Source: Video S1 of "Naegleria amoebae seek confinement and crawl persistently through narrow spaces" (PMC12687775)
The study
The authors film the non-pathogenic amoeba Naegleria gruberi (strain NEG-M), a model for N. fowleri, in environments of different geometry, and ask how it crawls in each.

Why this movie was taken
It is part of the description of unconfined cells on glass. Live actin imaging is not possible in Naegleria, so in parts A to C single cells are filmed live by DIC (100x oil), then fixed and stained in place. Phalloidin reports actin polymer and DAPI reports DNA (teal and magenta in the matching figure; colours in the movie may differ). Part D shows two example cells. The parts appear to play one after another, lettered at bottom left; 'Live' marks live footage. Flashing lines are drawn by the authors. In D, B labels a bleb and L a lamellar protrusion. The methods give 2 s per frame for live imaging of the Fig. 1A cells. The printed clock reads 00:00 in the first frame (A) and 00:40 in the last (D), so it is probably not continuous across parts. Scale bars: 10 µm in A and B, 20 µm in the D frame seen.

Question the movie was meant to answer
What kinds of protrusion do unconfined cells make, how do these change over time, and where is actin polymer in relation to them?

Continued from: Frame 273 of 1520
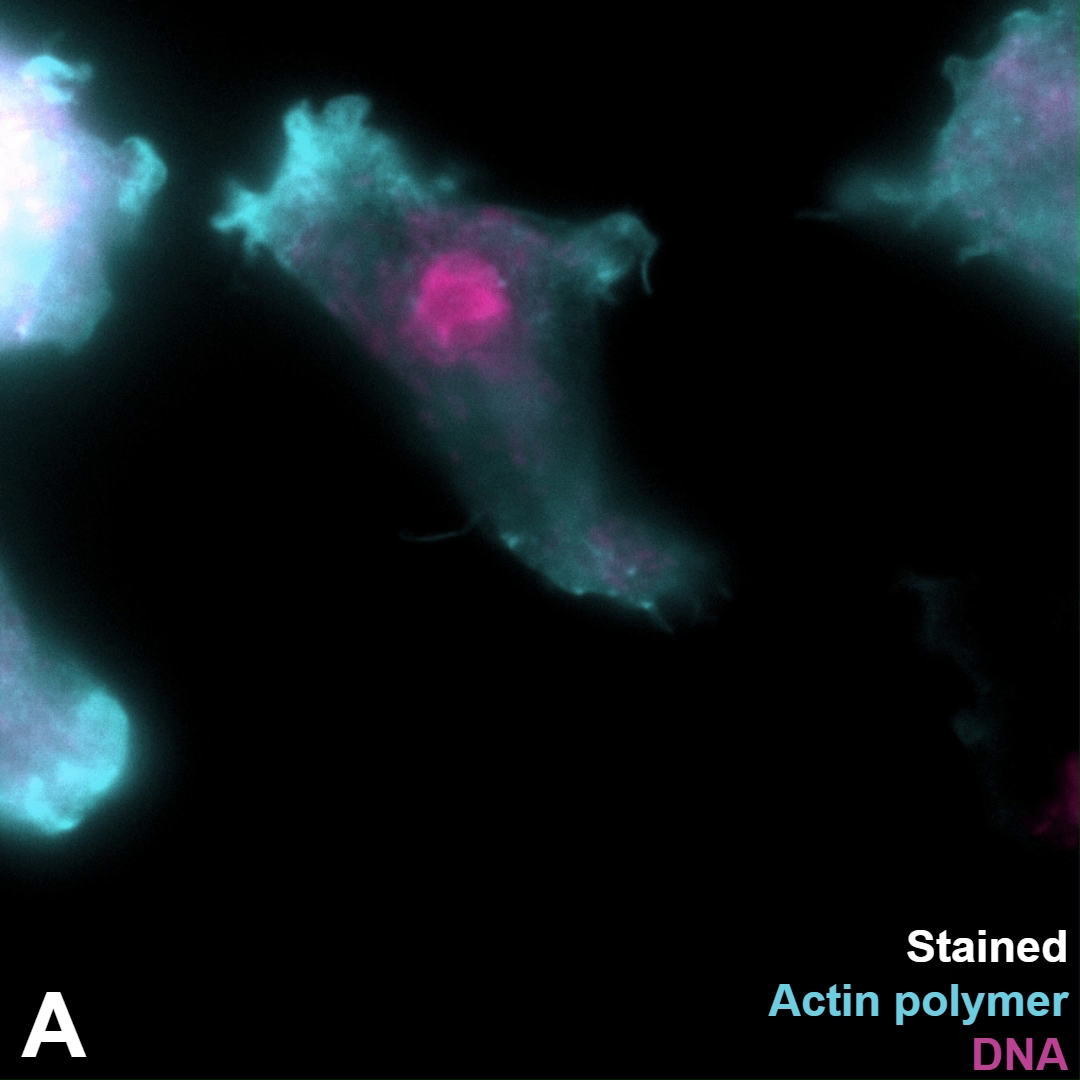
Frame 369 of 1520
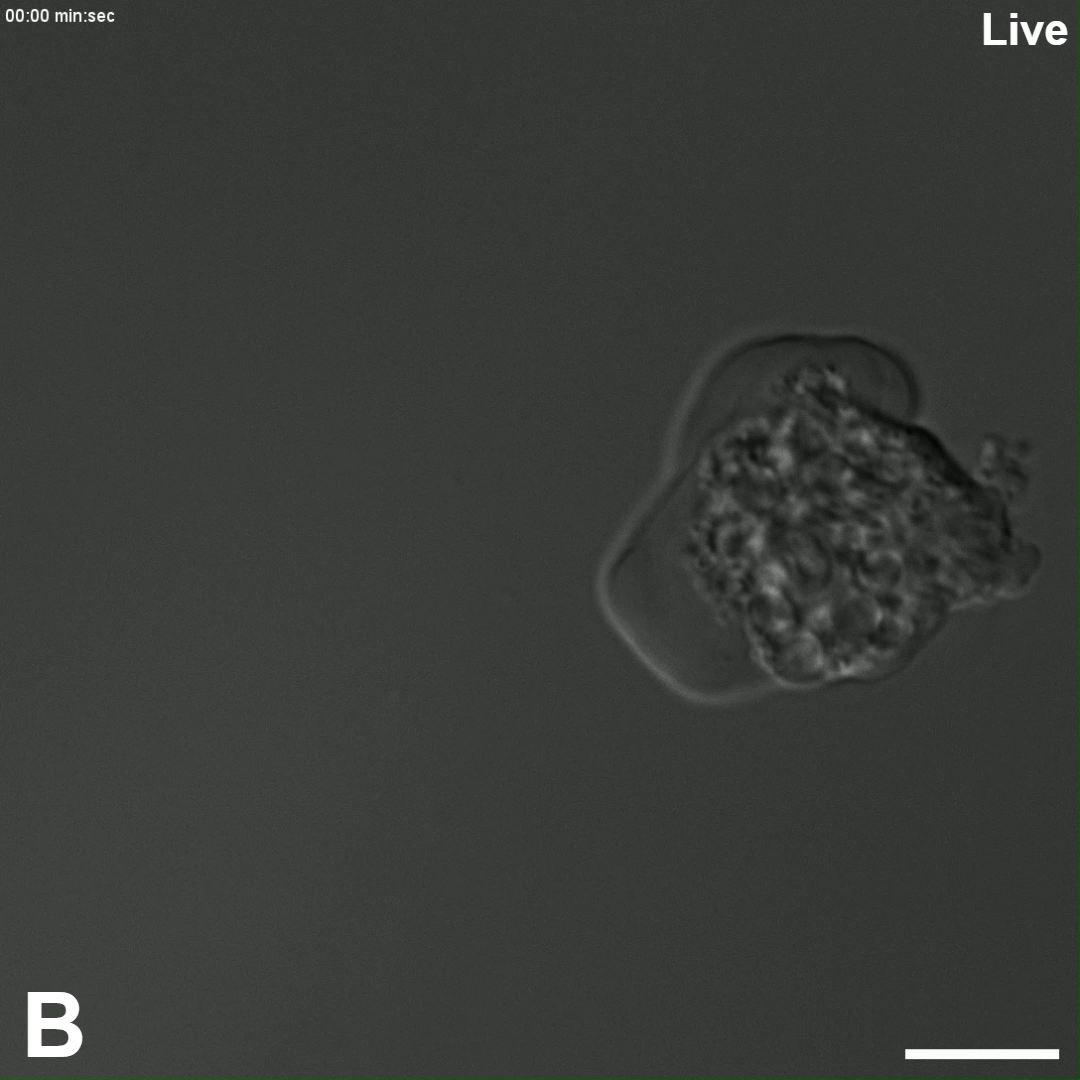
This second live amoeba, in a new part whose clock restarts at 00:00, is polarised along one axis. Two broad, organelle-free protrusions occupy neighbouring sectors of its presumed front, while the granule-packed body tapers to a small knob opposite, probably the rear. Unlike the first cell, with its separate arms, this one is compact, about 29 µm long, so its protrusions share almost one front.

The protrusions reach roughly 4 to 6 µm beyond the granules, and the sharp boundary suggests something holds organelles back. That could be a dense actin meshwork, as phalloidin supported in the first cell's lamella, or a cortex left behind as a bleb lifted off. The angular one looks more lamellar; the domed one, with its smooth, rounded margin, might be a bleb. Growth speed and later actin staining should help separate these.

A ringed body near the cell's middle may be the nucleus, although many vacuoles look similar. No movement can be judged yet.

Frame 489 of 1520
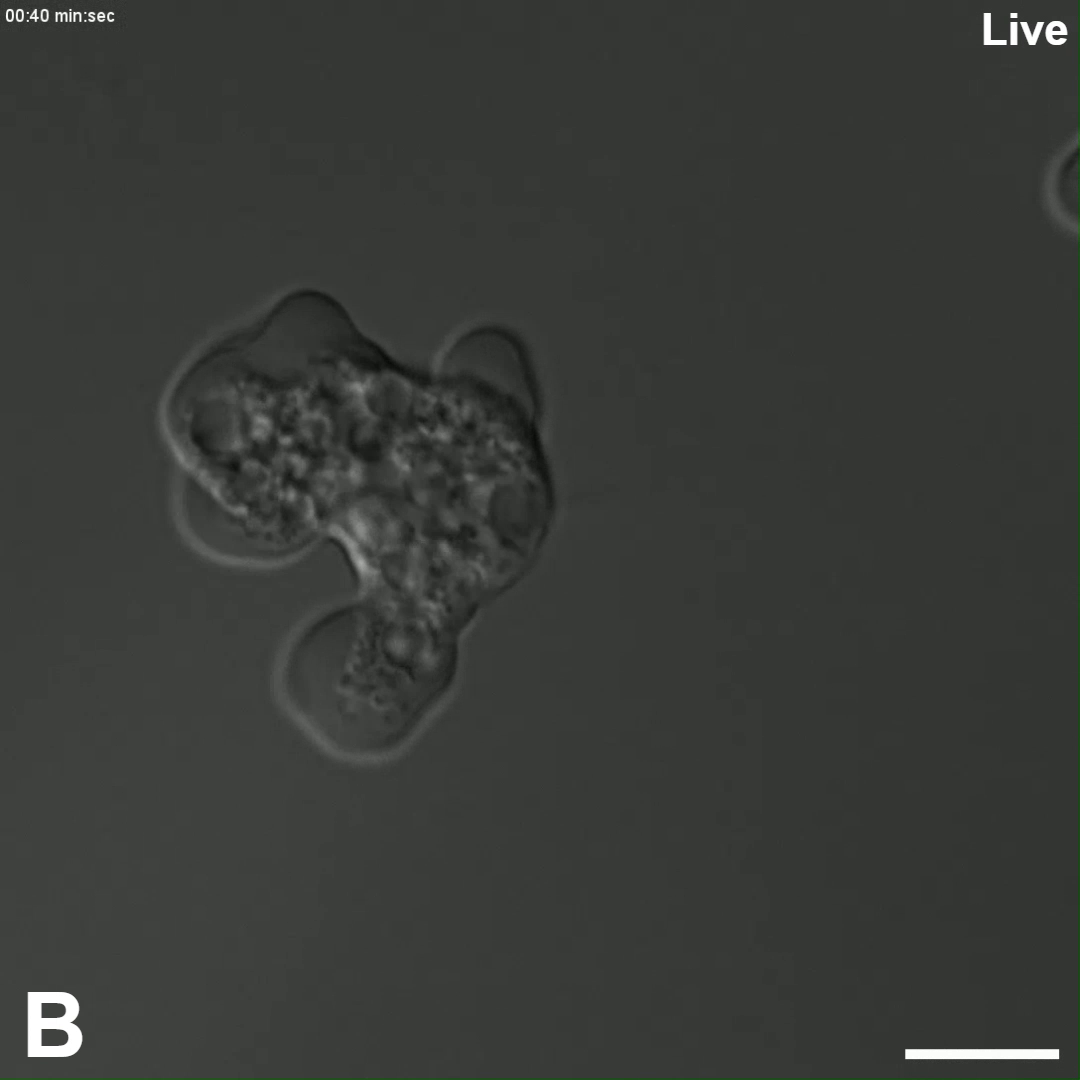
The second amoeba crawls about 30 µm in 40 s, roughly 0.75 µm/s, by continually replacing its protrusions while keeping one direction of travel. Its rear knob is gone by 6 s and the rear margin then rounds and follows fairly steadily, probably through cortical contraction and release of adhesions; debris stuck there is dragged along until at least 12 s.

The lamellar-versus-bleb split I drew between the first two protrusions does not hold up: both are remodelled within 6 s, and mostly smooth, rounded, clear lobes follow. Granules later enter the upper and lower lobes, and new clear caps form beyond. That suits pressure-driven blebs whose old cortex breaks down, but dense actin that later disassembles could also exclude granules. The front gains nearly 6 µm between 26 and 32 s, too coarsely sampled to decide.

A rear-side lobe narrows by 26 s and travels about 11 µm with the body, so it is probably not anchored to the glass. The lower arm, narrowed at its neck, still competes with the front.

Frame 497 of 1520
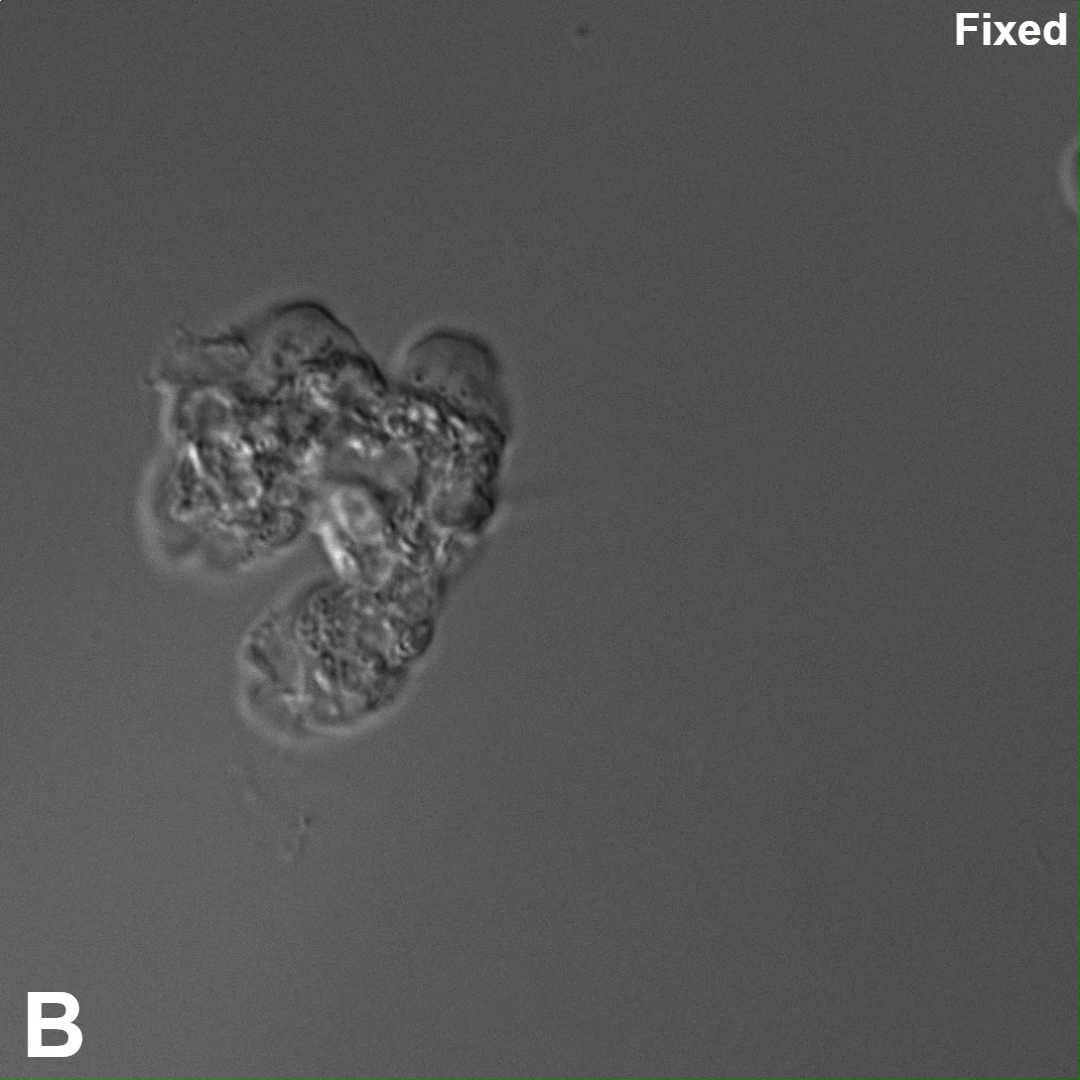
The second amoeba has been stopped chemically with its competing protrusions still out: the forked front, lower arm and rear-side lobe all survive fixation, so staining can be compared with its last live shape. The match is not exact. The rear margin and rear-side lobe sit about 2 to 3 µm farther forward while the leading edge barely advances, which could be a few more seconds of crawling or contraction during fixation.

The clear regions respond unevenly. One corner of the front is now ragged and the lower arm's clear zone is creased, with granules spread through more of it, probably from late inflow, partial deflation, or both. The rear-side lobe stays smoothly domed and nearly granule-free, so something, perhaps a rebuilt actin cortex, may support it. A thin thread runs back from the rear, probably a retraction fibre still stuck to the glass. Surface texture cannot identify blebs here; phalloidin should show which lobes hold actin throughout and which only at their rim.

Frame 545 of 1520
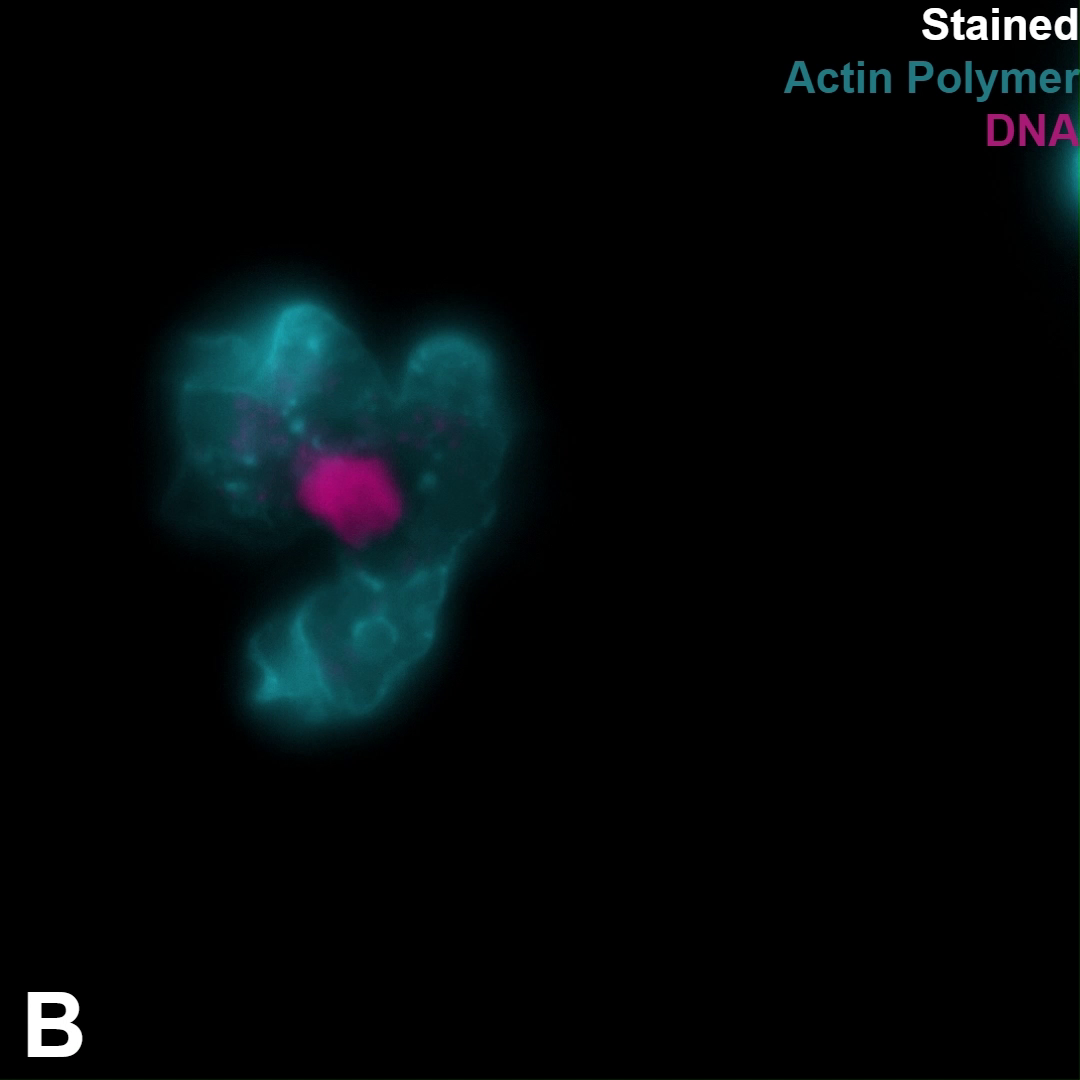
The second amoeba has actin polymer in most of its competing protrusions, unlike the first, which had its densest actin in the one front that won. The fixed cell stays unchanged before staining. Phalloidin then labels the upper front lobes, the lower arm and the rear-side lobe more strongly than the granule-packed middle, so dense actin could help exclude organelles. The granule-poor lower corner of the front is faint, perhaps a young bleb with little actin or a thinner, out-of-focus area.

In the lower arm, a curved actin line lies between the creased clear zone and the granules, with more actin beyond it. This could be old cortex left behind as a bleb expanded and rebuilt its cortex, though a membrane fold is possible. The rear-side lobe has a modestly brighter rim, but widefield signal cannot separate a filled meshwork from a cortical shell.

An actin ring in the lower arm may surround an endocytic vacuole. DAPI places the nucleus where the protrusions meet; fainter patches are probably mitochondrial DNA.

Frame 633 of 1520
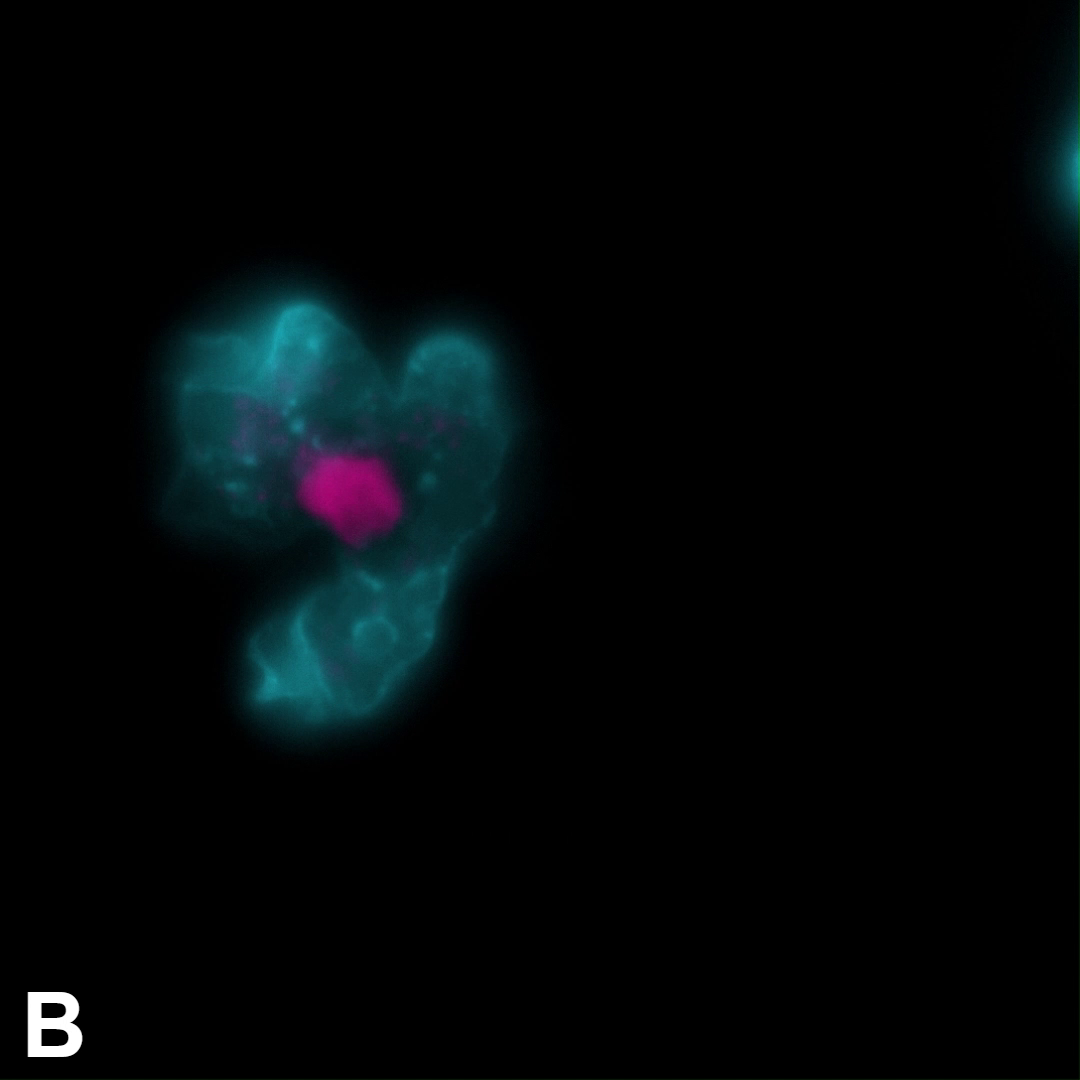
The fixed amoeba does not change, but the authors now mark two "Actin Arcs" in it, which strengthens my reading of the curved line in the lower arm and adds one I had missed at the base of the upper front lobe. Both arcs bow outward, toward the tips of their protrusions, and lie between brighter phalloidin signal and the dimmer, organelle-containing cytoplasm. That is what an old cortex would look like after membrane lifted off it. In other blebbing amoebae such as Dictyostelium, these actin scars disassemble within tens of seconds, so the lobes beyond them were probably recent.

Actin appears throughout the zone beyond each arc, so if these were blebs, polymer had already reassembled there; a hybrid of bleb and lamella also fits. Contractile arcs behind a lamella remain an alternative. The rear-side lobe has no marked arc, perhaps because its scar had already been dismantled or it formed differently.

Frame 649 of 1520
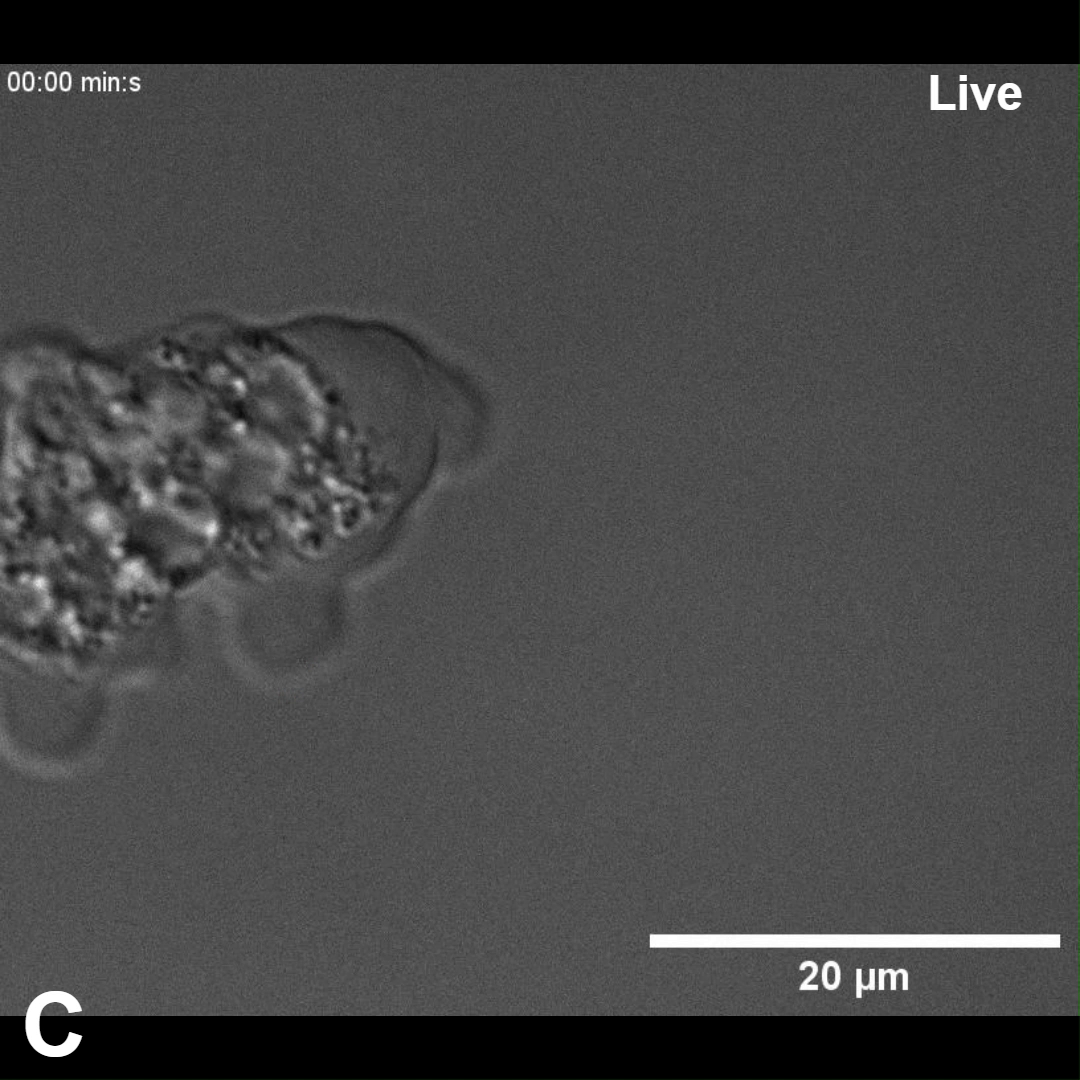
A third live amoeba, in a new part with its clock back at 00:00, looks the most bleb-like so far, with smooth, rounded, organelle-free lobes on more than one side. Part of the cell lies outside the field, so its full polarity is unknown. The probable front is a dome reaching about 5 µm beyond a sharply bounded mass of granules. That boundary curves outward, as an old cortex left behind by detached membrane would, but a dense actin meshwork excluding organelles could look the same.

A small, blurred lobe extends about 2 to 3 µm past the dome, with a faint line between them, perhaps a newer bleb at a different height. Two near-hemispherical lobes, each about 5 µm wide, project from one flank. They are out of focus while the body's granules are sharp, so they probably stand clear of the glass. Pressure could inflate unattached membrane this way, but only their growth, granule entry and later phalloidin can test it.

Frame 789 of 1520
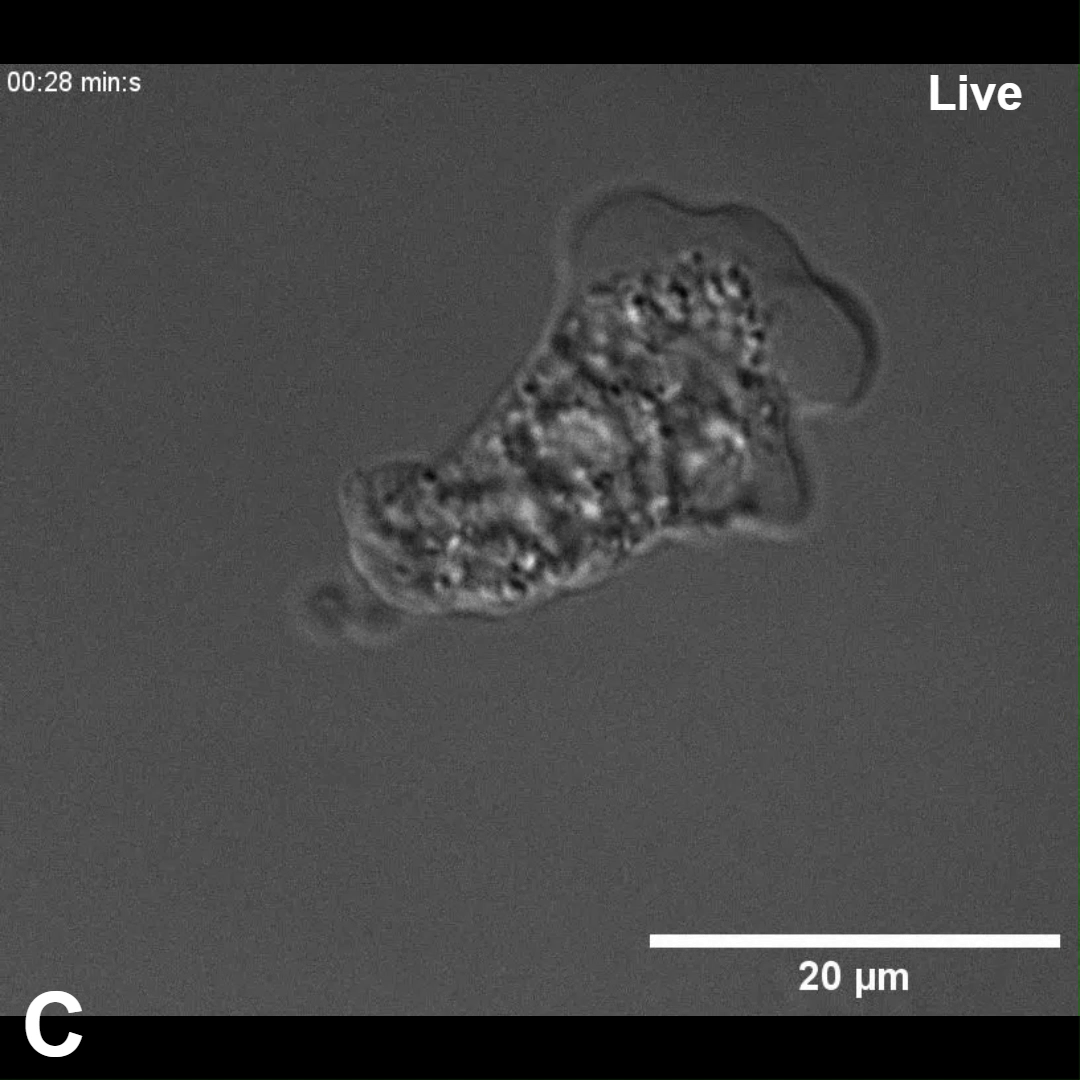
The third amoeba resolves a two-ended conflict by draining one arm into the other. Its outer flank lobe probably becomes the lower arm, which fills with granules and a vacuole by 4 s and lengthens to 10 s. This granule entry supports my bleb reading, while the lobe nearer the front merges into a broad clear margin. The arm then loses most of its granules by 14 s, and its tip retracts about 13 µm by 18 s, near 3 µm/s. Cortical contraction and weak attachment probably allow this; only small, out-of-focus knobs remain behind a blunt rear.

The front turns away from the arm and gains about 20 µm in 22 s. Its single smooth dome gives way to several clear lobes, with granules following, so bleb-like and lamellar phases may alternate.

From 22 to 28 s the outline barely moves, whereas granules still shift slightly. That is a pause, or possibly early fixation, although the label still reads "Live".

